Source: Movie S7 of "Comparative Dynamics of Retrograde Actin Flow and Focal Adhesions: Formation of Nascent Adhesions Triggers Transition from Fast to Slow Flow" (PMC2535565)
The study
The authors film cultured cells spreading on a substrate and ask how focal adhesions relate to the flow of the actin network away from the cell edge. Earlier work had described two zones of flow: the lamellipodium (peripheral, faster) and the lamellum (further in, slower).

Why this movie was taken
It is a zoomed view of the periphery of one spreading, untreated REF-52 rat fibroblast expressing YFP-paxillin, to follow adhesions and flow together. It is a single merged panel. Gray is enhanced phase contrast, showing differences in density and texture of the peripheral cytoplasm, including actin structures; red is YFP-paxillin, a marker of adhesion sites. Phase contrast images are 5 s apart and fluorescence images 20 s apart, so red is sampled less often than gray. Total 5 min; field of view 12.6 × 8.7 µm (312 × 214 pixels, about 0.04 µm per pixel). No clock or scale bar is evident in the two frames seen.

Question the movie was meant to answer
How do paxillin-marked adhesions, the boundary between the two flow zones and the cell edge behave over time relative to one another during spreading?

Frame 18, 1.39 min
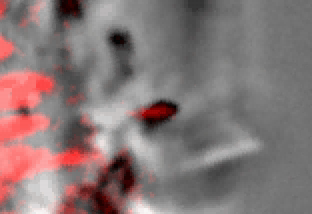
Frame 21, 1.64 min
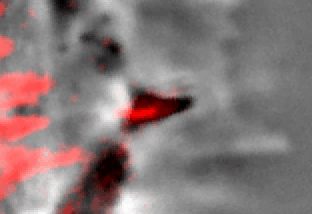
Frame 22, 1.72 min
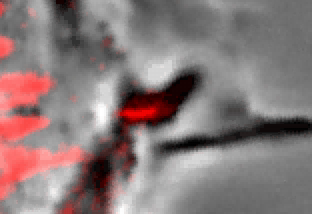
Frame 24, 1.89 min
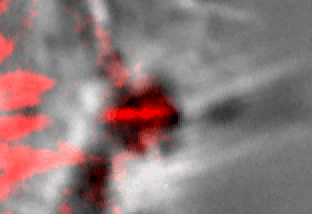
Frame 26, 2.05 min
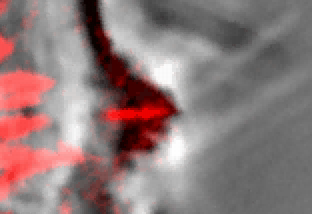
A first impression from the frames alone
The young adhesion is born roughly in line with an older adhesion and lengthens back toward its tip. Seen: at its first appearance the paxillin streak tilts so that its axis, extended toward the cell body, passes close to the outer tip of the middle older adhesion. The gap between its inner end and that tip falls from roughly 3 µm at 1.23 min to under about 1 µm by 4.7-5.0 min, because the young adhesion extends inward while its outer tip and the older tip hold. The notes recorded lengthening but not its direction toward a specific neighbour. Inference: both may sit on one actin bundle that guides scaffold addition. If so, a boundary jump would extend an existing tension line instead of starting an independent one. Chance alignment is possible because all adhesions here are roughly radial.

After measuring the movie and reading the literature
Young adhesion lengthens inward toward an older one
In one spreading rat fibroblast, a new attachment site keeps its outer end fixed and lengthens inward until it nearly reaches an older site, which fits ordinary growth with inward-flowing actin; its lining up with that neighbour may be chance.

When a fibroblast spreads, new attachment sites appear under the thin lamellipodium, and the slower lamellum advances to meet them. The first reader noticed that the new site in this movie points at an older one and lengthens back to it.

What could not be tested comes first. Actin was not imaged in this cell, local flow could not be measured, and there are too few births for a shuffled alignment test. The cause is therefore inferred.

What is seen is one event. From frame 16 to frame 60 the gap between the young adhesion's inner end and the middle older tip falls from 3.2 to 0.6 µm at one threshold and from 3.65 to 0.78 µm at another. The young outer end and older tip barely move, so the gap closes by inward lengthening. Saturation and bright phase bands make individual readings noisy, but not by micrometres.

The alignment is weaker. At birth the axis passes within 0.25 µm of the older tip. Later the core points 0.2-0.4 µm to one side, while a faint tail bends toward the tip. Older tips are about 1.5 µm apart, so chance would do as well perhaps a quarter to a third of the time, by my estimate.

Across movies, 3 of 5 young adhesions lengthen mainly inward: this one and both in Movie S6. Even in S6 the first growth was both ways, and one outer end also advanced. One adhesion in S9 grew at both ends and one in S8 hardly grew inward. The late speed here, 0.5-0.6 µm/min, resembles the paper's slow flow of 0.5 µm/min, although that was measured elsewhere. Growth from a fixed outer end with flowing actin is established, and in the same cell line filopodial adhesions lengthen rearward as the lamellipodium advances. I favour this at about 75%.

A shared bundle is neither shown nor excluded. No dark line joined the two sites before or at birth; a dark feature at frames 58-62 could be a bundle or a granule. Of four births examined, two align (this one and one in S8), one misses at birth and one is uninformative. In S8 an actin rib spans both sites around the birth, but it fades and the gap stays open. In a fly epithelium new adhesions do join existing stress fibres.

Figure 2C shows still frames of what I take to be this birth, and Figure 5 gives the maturing adhesion an inward tail but places it between older ones. I found no discussion of alignment in the passages read.

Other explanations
1. A shared actin bundle already joins the two sites and guides growth. About 17%. The deciding test (actin marker, many births) cannot be run on these files. FOR: birth axis within 0.25 µm. In one S8 pair the new adhesion lies on the older one's line in 7 of 8 frames measured, miss 0.15-0.5 µm at 2.4-2.8 µm separation (frame 16 misses by 1.64 µm, spoiled by a bright fold), and an actin-positive rib spans both at frame 14, around the birth. AGAINST: no dark phase line in S7 at or before birth, although the paper says phase shows bundles; the S8 rib fades and the gap stays open; the S6 right birth misses its nearest older tip by about 0.5-0.75 µm at birth, 0.2-0.4 µm later; S7 alignment loosens with age.
2. Merge or saturation artefact as the main cause. About 5%. FOR: red is clipped over bright phase, so the inner edge flickers. AGAINST: three thresholds agree and the change exceeds 2.5 µm.
3. Whole adhesion slides inward. Under 2%: outer end fixed in S7.
4. Older tip grows outward to meet it. Under 2%: tip stationary.

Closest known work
Nearest: PMC4167701 (opened at keyword passages): in REF52 cells, filopodial beta3-integrin adhesions lengthen rapidly rearward when the lamellipodium advances over them, and lamellipodial cycles help them mature. Same cell line and direction; differs in marker and filopodial origin, and no older tip is described as a target in the passages read.
PMC3726642 (opened at keyword passages): 'Focal adhesion elongation occurs along an actin bundle template'; peak about 0.15 µm/min, about half the flow rate. Differs: U2OS, slower, no neighbour.
PMC12642665 (opened at keyword passages, a check, preprint): distal end anchored, proximal end grows centripetally with retrograde flow. Same geometry; no neighbour.
PMC8610420 (opened at keyword passages): in fly follicle cells new adhesions are added to the front of an existing stress fibre as actomyosin links them. Closest to the first reader's inference; different tissue.
PMC2827253 and PMC3275371 could not be opened.
Left as new: only the possible aim at an older tip, which is untested.

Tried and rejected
Gap-strip flow by cross-correlation: scattered, and the same method did not recover fast lamellipodial flow, so it proves nothing. Pooled alignment test in S8: 42-49 segmented objects per frame, mostly not births, so only one pair was measured. S9: one small adhesion ahead of a larger group grew at both ends (inner x 101 to 95, outer 106 to about 110 px) and joined it at threshold in many frames from 61; small and threshold-dependent, with joined and separate readings alternating.

